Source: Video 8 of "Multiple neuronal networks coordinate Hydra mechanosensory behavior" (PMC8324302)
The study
The authors hold Hydra vulgaris, a small freshwater polyp with a diffuse nerve net, in microfluidic chambers, press on the body with a small air-driven valve, image calcium in neurons or epitheliomuscular cells, and cut away body regions to ask what each contributes to spontaneous and touch-evoked behaviour.

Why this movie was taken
It is the unstimulated recording of a "headless" animal (label: "No stim", "Without Hypostome"). A cut below the hypostome removed about the upper third of the body, including the tentacles; resected animals were imaged 6-12 h later. Neurons express the calcium sensor GCaMP6s (green, brighter when calcium rises). Widefield fluorescence, single view, chamber about 110 µm tall; the animal can move and change shape. The blue dashed circle, labelled in the first frame, marks the peduncle region measured; the blue trace below is its fluorescence over the movie, and the grey vertical line marks the current time. Playback about 100x; no clock or scale bar.

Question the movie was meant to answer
What spontaneous neural calcium activity, if any, occurs in an animal without its head, where, and how often?

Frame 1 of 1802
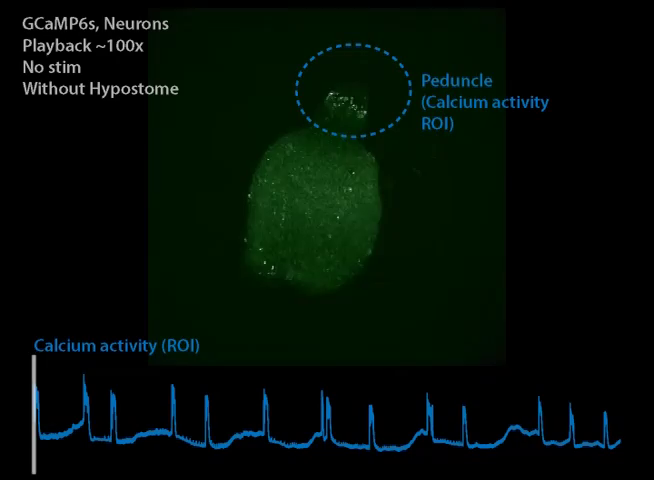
Hydra's body is a tube of two epithelial layers whose cells are also its muscle: ectodermal fibres run lengthwise and shorten the animal, while endodermal fibres run around it and help it lengthen. A diffuse nerve net drives them. In intact animals, contraction-burst neurons fire together along the body as it shortens, whereas separate rhythmic-potential networks are active between bursts, one of them linked to elongation. Neurons are especially dense in the hypostome, around the mouth, and in the peduncle, above the foot. This animal has lost the hypostome and tentacles, so the recording asks whether the remaining net can still generate coordinated activity unprompted.

The animal is probably in a contraction burst now: the body column is short and rounded, and peduncle neurons shine together with GCaMP6s, reporting raised calcium, as the measured signal starts high. A few bright cells also sit at the opposite end, presumably near the healing cut, but one frame cannot show whether they are firing in step with the peduncle. The full trace already shows about fourteen tall events, with small pulses and slow swells between them. Because the tissue can move within the fixed circle, the swells may partly reflect the animal lengthening or shifting rather than neurons firing.

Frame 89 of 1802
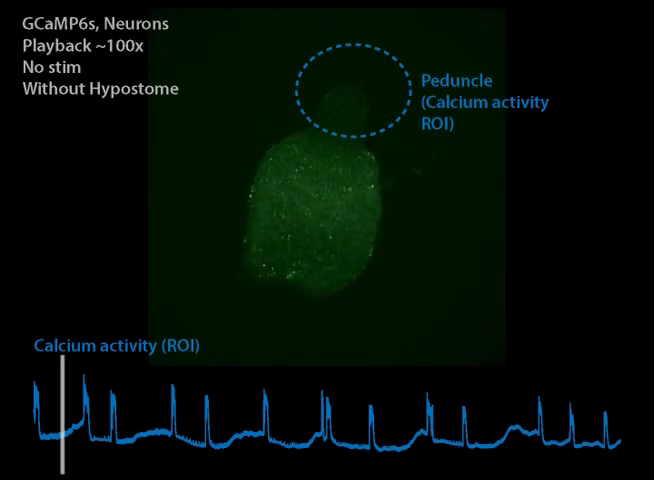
The peduncle neurons have completed their burst and gone quiet. They were not yet at full strength in the opening frame: within about eight frames many more cells lit and the measured signal climbed to its peak, while the lit peduncle was pulled in against the body column, as expected if these neurons drive ectodermal muscle. By about frame 21 almost the whole group had dimmed together, the measured signal fell steeply, and the faint peduncle slowly extended again. Such a shared shutdown fits a coupled contraction-burst network falling silent, with calcium then cleared from its cells, rather than neurons stopping one by one.

Scattered column neurons brightened with the burst and faded soon after it, so some of them probably belong to the same network. Others in the column and near the presumed cut end remain visible after the peduncle darkens; they may belong to other networks, or simply have high resting fluorescence. The column stays almost as short and rounded as before, so its shape was weaker evidence for a burst than my first note implied; the synchronous peduncle firing and retraction are better evidence.

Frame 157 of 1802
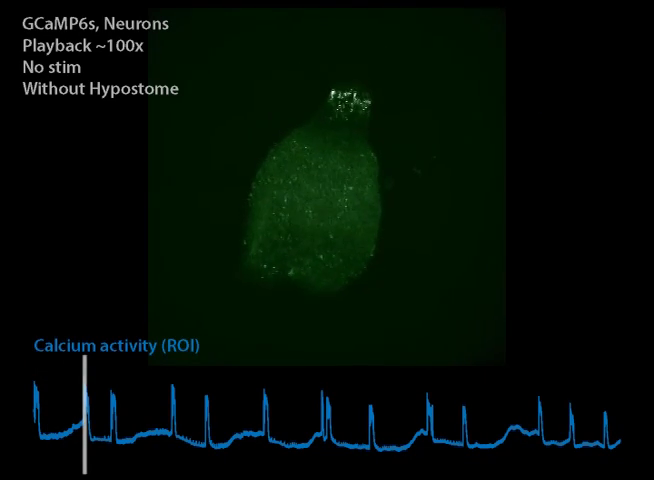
The peduncle neurons have fired a second burst together with no stimulus, so the animal can restart this activity without its hypostome or tentacles. After a long quiet stretch, a cluster in the outer peduncle, toward the foot, lit up abruptly as GCaMP6s reported calcium rising across it. Such shared onset fits a coupled contraction-burst network recruited by a pacemaker, probably local, though the order of firing is not resolved. One or two cells at the foot end had flickered on their own around frames 93 to 109 without recruiting the rest.

Before the burst, the animal lengthened by about a tenth, the peduncle drawing out and the column narrowing toward it, while the measured signal crept upward in step. No larger group of peduncle cells lit then, so that swell probably reflects tissue entering the measured region, although weak activity remains possible. Lengthening between bursts would fit relaxing ectodermal muscle, perhaps with endodermal contraction.

The muscle response is already well under way: within a few frames of onset the extended peduncle has been pulled sharply back toward the column, which is also wider. Column neurons show at most a modest, scattered brightening, perhaps because contraction-burst neurons are sparser or dimmer there.

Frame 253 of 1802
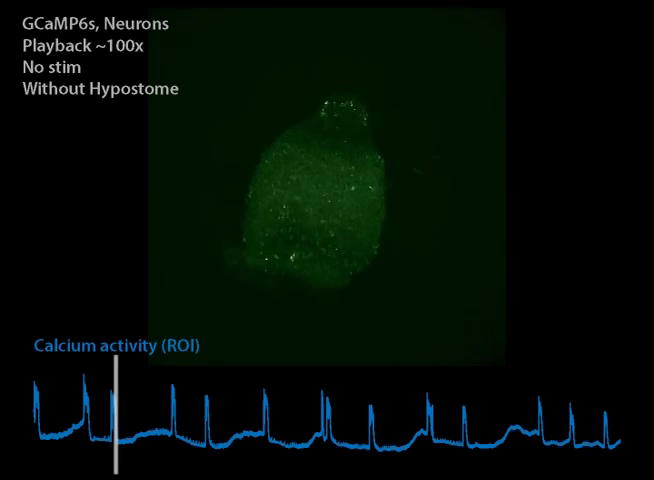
The peduncle network has finished its second burst and fired a third, and this one is now ending: the lit neurons are dimmer than at the last onset and sit closer to the column, while the measured signal is at the falling edge of a multi-peaked event. Those peaks suggest repeated volleys that GCaMP6s partly blurs together. The peduncle was dark and only partly re-extended beforehand and is now drawn in, with the whole animal slightly shorter, as expected if these neurons drive ectodermal muscle.

The gap was only about half the previous one and had a flat baseline, so the rhythm is irregular and a slow swell is not needed to trigger a burst. As the second burst faded, a few cells stayed bright after most had dimmed, so my earlier picture of a uniform shutdown was too strong; stronger firing or slower calcium clearance could explain it.

Scattered column neurons brighten during both bursts and fade within a few frames while the body is still short, so tissue packing alone does not explain it; some probably join the contraction-burst network. Neurons near the cut end stayed visible throughout the silence, again out of step with the peduncle.

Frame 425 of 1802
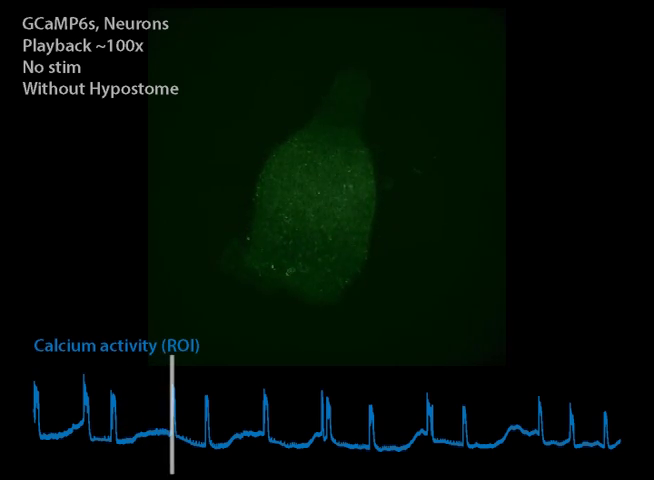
The peduncle network has stayed silent through the longest gap so far, more than twice the last, while the animal relaxed and lengthened by nearly a fifth. The lit neurons went dark soon after the third burst, and the peduncle then extended into a slender stalk as the column became longer and narrower. Most of this lengthening came in the first half of the gap. Relaxing ectodermal muscle, probably helped by endodermal fibres squeezing the fluid-filled tube, would explain it, so elongation does not require the head.

The measured signal swelled as the animal lengthened, then levelled off once its shape steadied, with no collective peduncle flash. This strengthens the view that the swell largely reflects tissue moving through the region, although weak or diffuse activity remains possible. A fourth burst is now due: the trace is at its sharp rise, but the peduncle cells are not yet visibly lit.

Neurons near the cut end dimmed while the body lengthened and have stayed dimmer, with individual cells still flickering, through lower calcium or tissue shifting out of focus.

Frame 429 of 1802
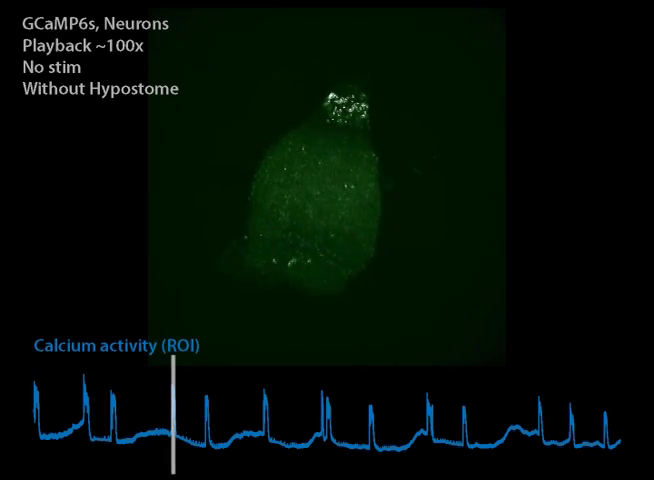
The peduncle network has fired its fourth burst, ending the long silence within a few frames, and the animal is already shortening. Dozens of neurons in the outer peduncle have gone from undetectable to bright with GCaMP6s. The slender stalk has been pulled in toward the column, while the column has become slightly shorter and broader, with its cut end drawn in too. Firing and shortening arrive too close together here to order them, but both fit a contraction-burst network exciting ectodermal muscle. The fast collapse contrasts with the slow lengthening before it, as expected if muscle is actively driven and then gradually relaxes.

The narrow zone joining peduncle to column stays dark, but several scattered column neurons have brightened with the burst, one near the peduncle and others in mid-column. In other animals a separate contraction circuit runs through the body column and fires in step with the peduncle circuit after the first spike [PMC8144215], so sparse column neurons probably carry the burst to the column's muscle, perhaps helped by electrically coupled epithelial cells. Some cut-end neurons have also brightened, so their earlier dimming was at least partly reversible; weak recruitment or tissue returning to focus could explain this.

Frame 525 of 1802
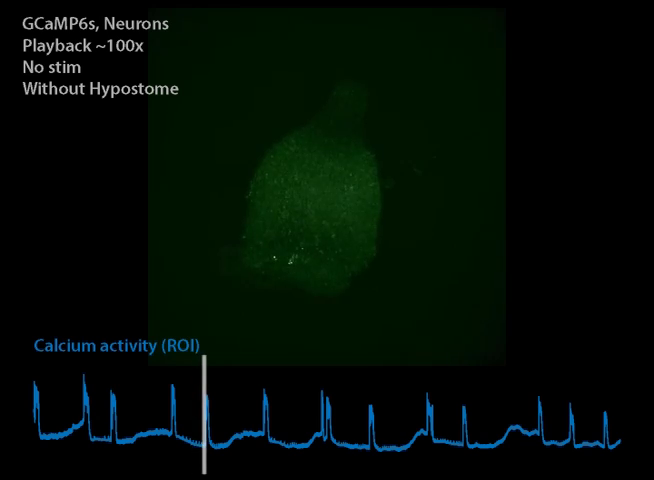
The peduncle network fell silent soon after its fourth burst and is now at the edge of a fifth: the measured signal is starting its sharp rise, but no peduncle neurons are visibly lit. The silence lasted only about half as long as the previous one, though longer than the gap between the second and third bursts, so the headless net keeps restarting at irregular intervals.

The animal barely lengthened this time. The peduncle eased out slightly into a faint stalk, while the column stayed short and broad, and the measured signal drifted down instead of swelling. This strengthens the link between swells and elongation, and shows that full relaxation is not required before another burst.

Small pulses, roughly nine frames apart, ride on that falling baseline without any visible flash. They could be weak firing by a few peduncle neurons, perhaps a rhythmic-potential network, or slight tissue movement. A few cut-end neurons stay bright throughout, again independently of the peduncle, while their neighbours fade modestly.

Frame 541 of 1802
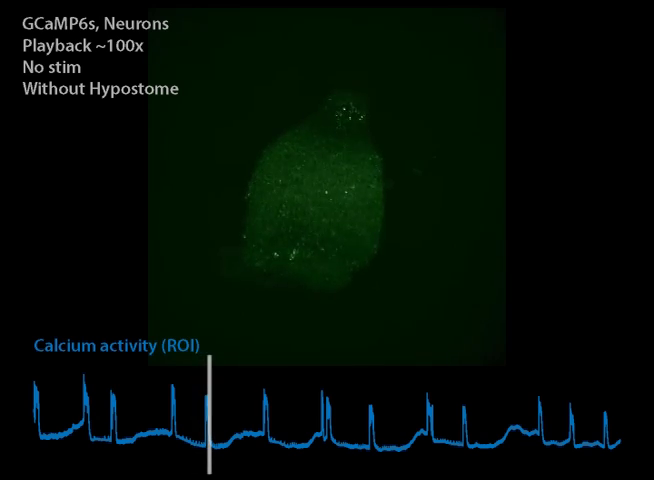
The peduncle network has fired its fifth burst and is already shutting down. Its neurons lit together abruptly and stayed bright through most of the interval, so the burst is a sustained episode, probably of repeated volleys. Now only a few remain dimly lit, and the measured signal has fallen from its peak, again suggesting a shared stop with uneven firing or calcium clearance.

This time the order is clearer: the neurons were bright while the peduncle was still nearly fully extended, and most of its shortening followed. That supports neurons driving ectodermal muscle, though the total shortening is small because the animal had barely relaxed beforehand.

A few scattered column neurons brightened as the burst progressed, and two in mid-column remain bright while the peduncle dims. They may be sparse contraction-burst neurons, or cells of another network responding to the contraction; movement into focus could also contribute. The familiar cut-end cells stayed bright throughout, with no matching flash.

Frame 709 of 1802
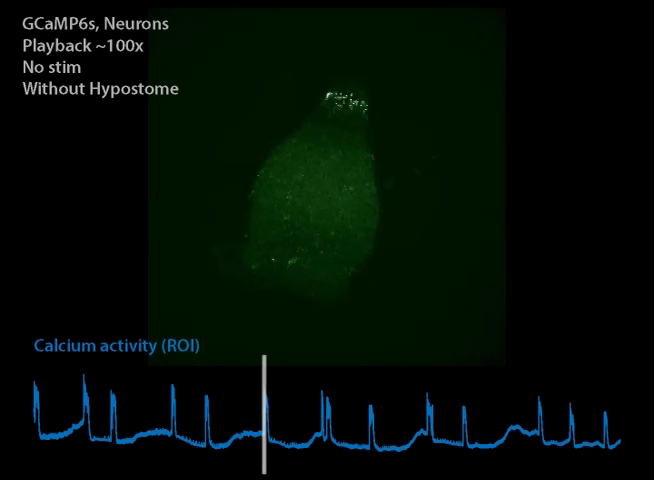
The peduncle network has fired its sixth burst after another long silence, about as long as the gap before the fourth. Its neurons darkened soon after the fifth burst and made no collective flash until an outer-peduncle cluster lit with GCaMP6s. Partway through the silence, around frame 645, a few cells at the foot end flashed and faded within a few frames without recruiting the rest, so isolated firing there does not necessarily start a burst. The peduncle has begun to retract, but the animal keeps most of the length it gained, so muscle again follows the neurons.

The animal stayed short for about a third of the silence; then the peduncle stretched into a stalk and the column narrowed. The measured signal swelled with this lengthening, then levelled off as the shape steadied, repeating the earlier long gap. So relaxation seems to go further when bursts are farther apart.

The two mid-column neurons went dark with the peduncle and have not relit at this onset, consistent with cells joining late in a burst or responding to contraction. Individual cut-end neurons changed brightness during the silence, without a shared flash, again suggesting local activity or movement through focus.

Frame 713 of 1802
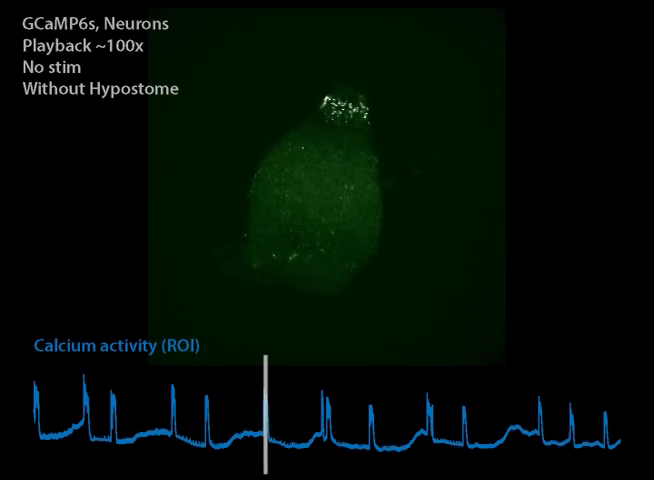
The sixth burst is still building, and its muscle response is now visible: the peduncle pulls in toward the column, and the column becomes slightly shorter and broader. As the retraction I expected unfolds, GCaMP6s brightens further across the outer peduncle, and more neurons light between the first cluster and the column. The burst was therefore not at full strength when its first neurons lit. Repeated volleys adding calcium, plus recruitment of further cells, would explain the build-up, although contraction also packs neurons closer together. Firing again precedes most of the shortening, this time from a relaxed body, which strengthens the case that these neurons drive ectodermal muscle.

One column neuron near the peduncle lights early and stays lit, while small cells toward the cut end brighten modestly. Sparse contraction-burst neurons may therefore join soon after onset, not only late in a burst, though tissue moving into focus could contribute. The narrow zone between peduncle and column remains mostly dark, so how excitation crosses it is still unresolved.

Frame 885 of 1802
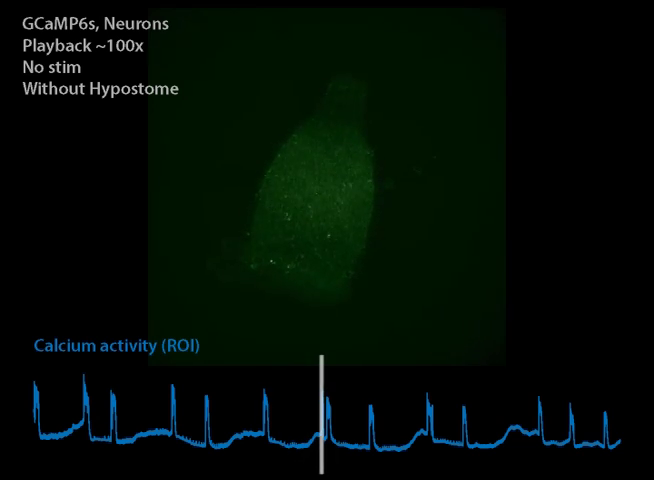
The peduncle network has completed another long silence, about as long as the one before it, so the earlier run of alternating long and short gaps does not hold. The sixth burst ended promptly, and the measured signal is only now rising sharply into a seventh, with no peduncle cluster yet visibly lit.

The animal did not lengthen as soon as firing stopped. Its column stayed short and broad for more than half the silence, then narrowed and stretched late, tapering into the extended peduncle. The measured signal stayed low, with small pulses soon after the burst, and swelled only with this late stretch, again tying swells to shape. Such a delay suggests that lengthening is more than passive ectodermal relaxation; endodermal fibres may be separately recruited, probably by a network outside the contraction-burst system.

As the column narrows, a few of its neurons become more visible, through activity or a change of focus. Cut-end neurons brighten and dim individually, without following the peduncle.

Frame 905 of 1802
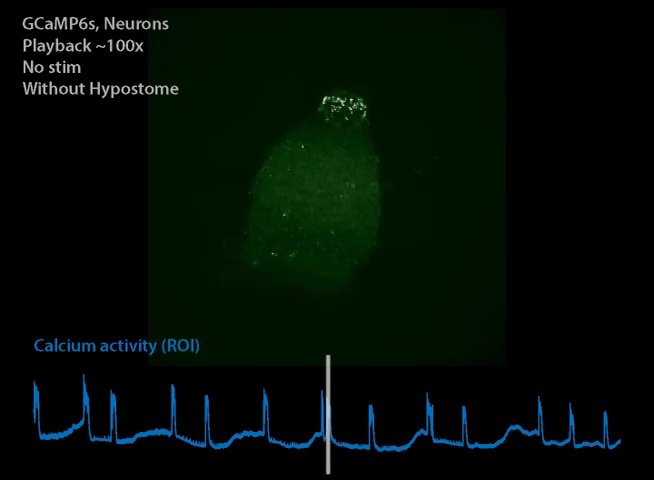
The peduncle network has fired a brief seventh event, fallen silent, and fired again after a far shorter gap than any before. The first flash lit the outer peduncle with GCaMP6s and drew it partly inward, shortening the animal by several per cent, but only a few dim cells remained moments later. After a dark pause of about ten frames the same region relit strongly and the animal shortened further. The trace matches, with a narrow spike followed by a broader, multi-peaked event.

The first was probably one or a few volleys, like the isolated contraction pulses known in intact Hydra, and the second a fuller burst. A brief discharge may leave the pacemaker excitable, whereas a full burst imposes longer silence. The peduncle held its shortened position through the pause with almost no re-extension, so muscle relaxes far more slowly than the neurons fall silent, and successive volleys can add their shortening.

A column neuron near the peduncle brightens faintly with the first event and more clearly with the second, supporting sparse recruitment there. Cut-end neurons stay bright through both flashes and the pause.

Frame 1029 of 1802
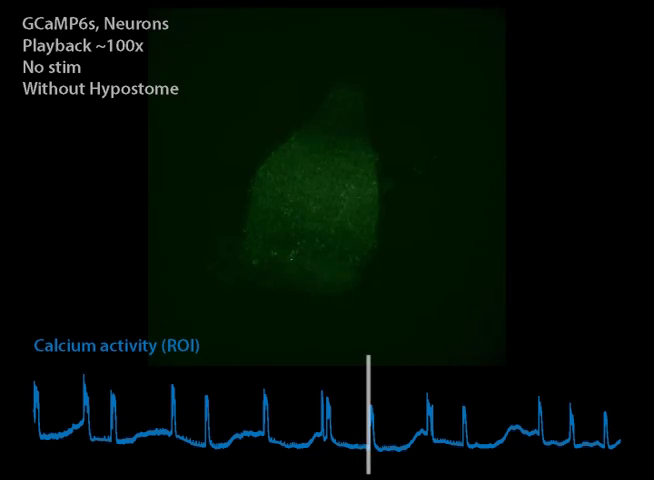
The peduncle network ended its eighth event promptly and has now finished a silence of intermediate length, longer than the gap before the fifth burst but shorter than the long ones. The measured signal is just starting its rise into a ninth event, and no peduncle neurons are visibly lit yet. The range of gaps argues against just two fixed burst intervals, though longer silence after this fuller burst fits my suggestion that burst size affects recovery.

The peduncle eased out into a faint stalk, but the column stayed short and broad, and no swell appeared. As in the delayed stretch before the seventh event, silence alone does not lengthen the column. Any small pulses in this baseline are fainter and less regular than those after the fourth burst.

The bright column neurons darkened with the peduncle, supporting their link to the burst. Individual cut-end neurons brightened and dimmed repeatedly while nearby tissue barely moved, so local activity now seems likelier than constant resting fluorescence, although focus changes remain possible.

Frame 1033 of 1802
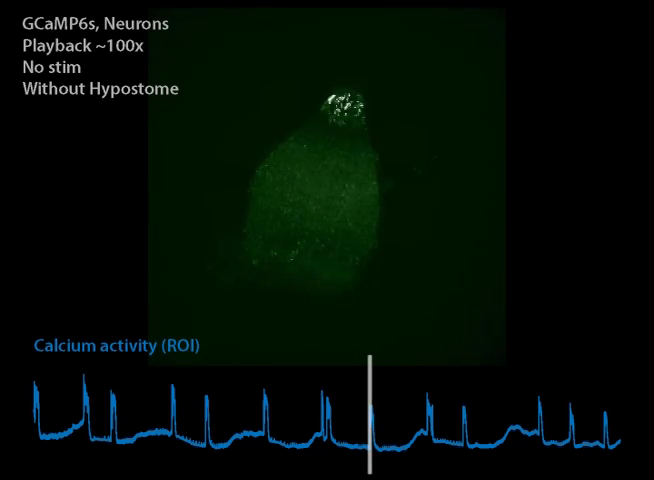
The peduncle network has fired its ninth event, with dozens of outer-peduncle neurons going from undetectable to bright with GCaMP6s within a few frames. The cluster is already strong when it first becomes visible, so this onset looks more abrupt than the sixth burst's build-up, although catching it a frame or two later in the burst would look the same. Such near-simultaneous recruitment fits a tightly coupled contraction-burst network, but the frames are too widely spaced to show where firing begins.

The muscle response has barely started: the peduncle is at most slightly drawn in, and the column keeps its length, width and cut-end position. Calcium again rises before most shortening. With the column still short, little further contraction may be possible.

The zone joining peduncle to column stays dark, and only one or two small column cells near it brighten faintly. Mid-column and cut-end neurons do not change beyond their usual flicker, so this onset gives no evidence that another network is either recruited or suppressed there.

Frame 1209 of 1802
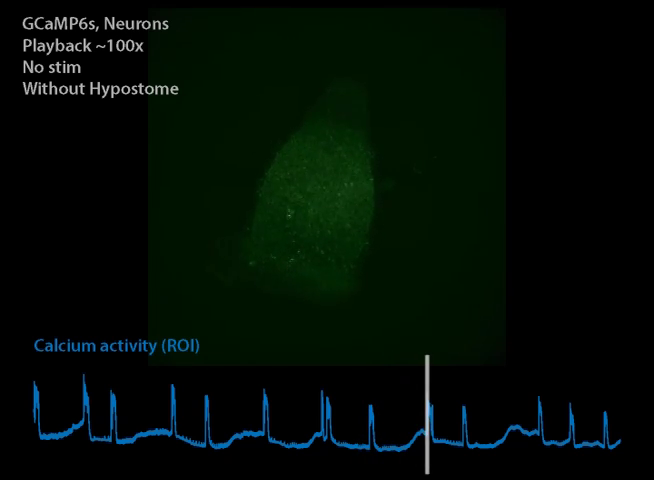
The peduncle network ended its ninth burst and has completed another long silence, similar to the longest gaps before it. That burst peaked lower on the trace than the eighth but lasted at least as long and lit at least as many neurons, so the longer silence after it is still compatible with burst size affecting recovery; the large second burst, followed by a short gap, is not. The measured signal is just reaching its sharp rise into a tenth event, with the peduncle still dark.

The column again stayed short and broad for about half the silence, then narrowed and lengthened, tapering into an extended peduncle. The measured signal stayed flat until this stretch and swelled with it, repeating the delayed lengthening before the seventh event. A separately timed drive to endodermal muscle remains a plausible cause.

Just as the trace turns upward, a small group of mid-column neurons flashes, before any peduncle cell is visibly lit. They could fire ahead of the burst, belong to another network, or have moved into focus. Cut-end neurons brightened and dimmed at least twice during the silence, even while the tissue was nearly still, supporting independent local activity.

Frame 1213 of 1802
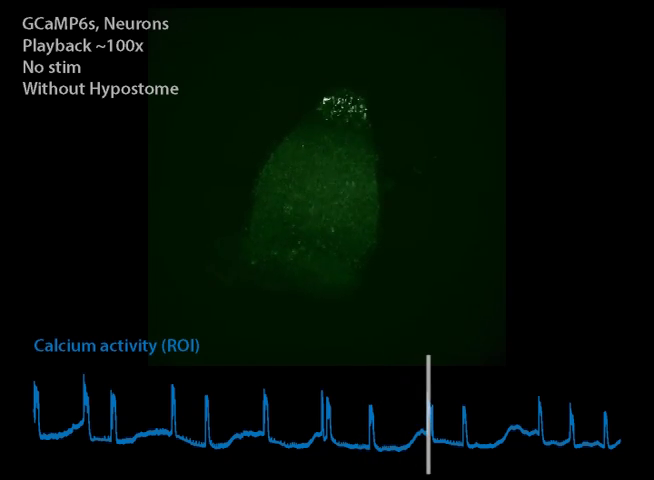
The peduncle network has fired its tenth event, and muscle is already responding: within four frames dozens of outer-peduncle neurons go from undetectable to bright with GCaMP6s, the extended peduncle is pulled toward the column, and the column becomes slightly shorter and broader. At the ninth onset, from an already short body, almost nothing moved. Similar firing here meets relaxed, lengthened muscle, supporting the idea that starting length limits how much shortening a burst can produce.

The mid-column group that flashed just before fades as the peduncle lights. So brief a flash, right at the onset, could be early recruitment, another network, or tissue passing through focus as the column moves; it cannot show which. Cut-end neurons, which had already dimmed before the burst, change little as it begins.

One small column neuron near the peduncle brightens, again suggesting sparse recruitment, while the zone between them stays mostly dark.

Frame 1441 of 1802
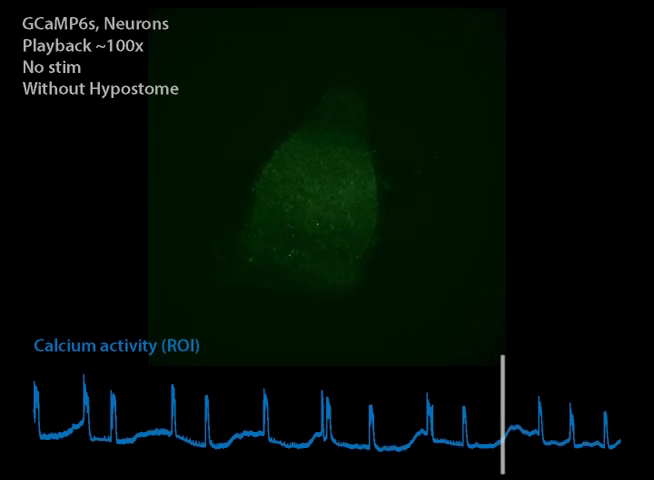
The headless animal has fired an eleventh peduncle burst and is now, about a hundred frames later, starting to lengthen. The tenth event proved one of the longer bursts, a multi-peaked episode of nearly twenty frames, yet only a short silence followed, as long as the one before the fifth burst. That weakens my idea that burst size sets recovery time. The peduncle eased out little and the column stayed short. The outer-peduncle neurons then lit together again with GCaMP6s, and the peduncle drew in against a slightly broader column, a small response from a body with little length to lose. A column neuron near the peduncle again brightened with the burst.

After that burst the column stayed short and rounded for most of the time since. Only lately has it begun to narrow and taper into an extending peduncle, as the measured signal turns upward without any peduncle flash. A similar lag followed the ninth burst, which favours a separately timed elongation drive over simple relaxation.

A small mid-column neuron brightens with this stretch, repeating the earlier hint of an elongation-linked network, though focus could contribute. Cut-end neurons faded before the stretch and partly recovered, again independently of the peduncle.

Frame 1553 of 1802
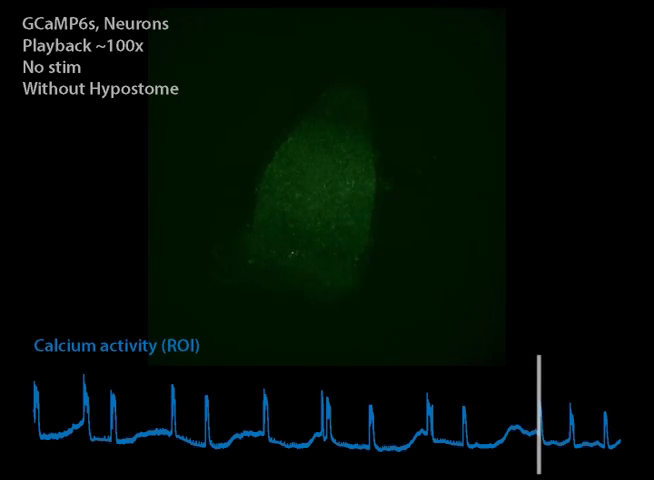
The peduncle network has completed the longest silence of the movie so far, roughly a third longer than the long gaps before it, and the measured signal is only now reaching its sharp rise into a twelfth event, with no peduncle cluster yet lit. This silence followed the modest eleventh burst, which further weakens the idea that burst size sets recovery time.

The stretch that had just begun continued early in the interval: the column narrowed and tapered into the peduncle. The column then stayed long and narrow, but over the rest of the silence the peduncle slowly eased back, giving up about a quarter of the length the animal had gained. Sustained column length suggests that elongating drive continues or that ectodermal muscle stays relaxed, while the peduncle partly recovers its tone without a burst.

The swell peaked at full stretch and then fell as the peduncle eased back. It therefore keeps following how far tissue extends through the measured region, although a change in diffuse activity could contribute.

The mid-column neuron that brightened with the stretch has faded while the body remains long, so its link to elongation is uncertain. Other column and cut-end neurons flicker individually.

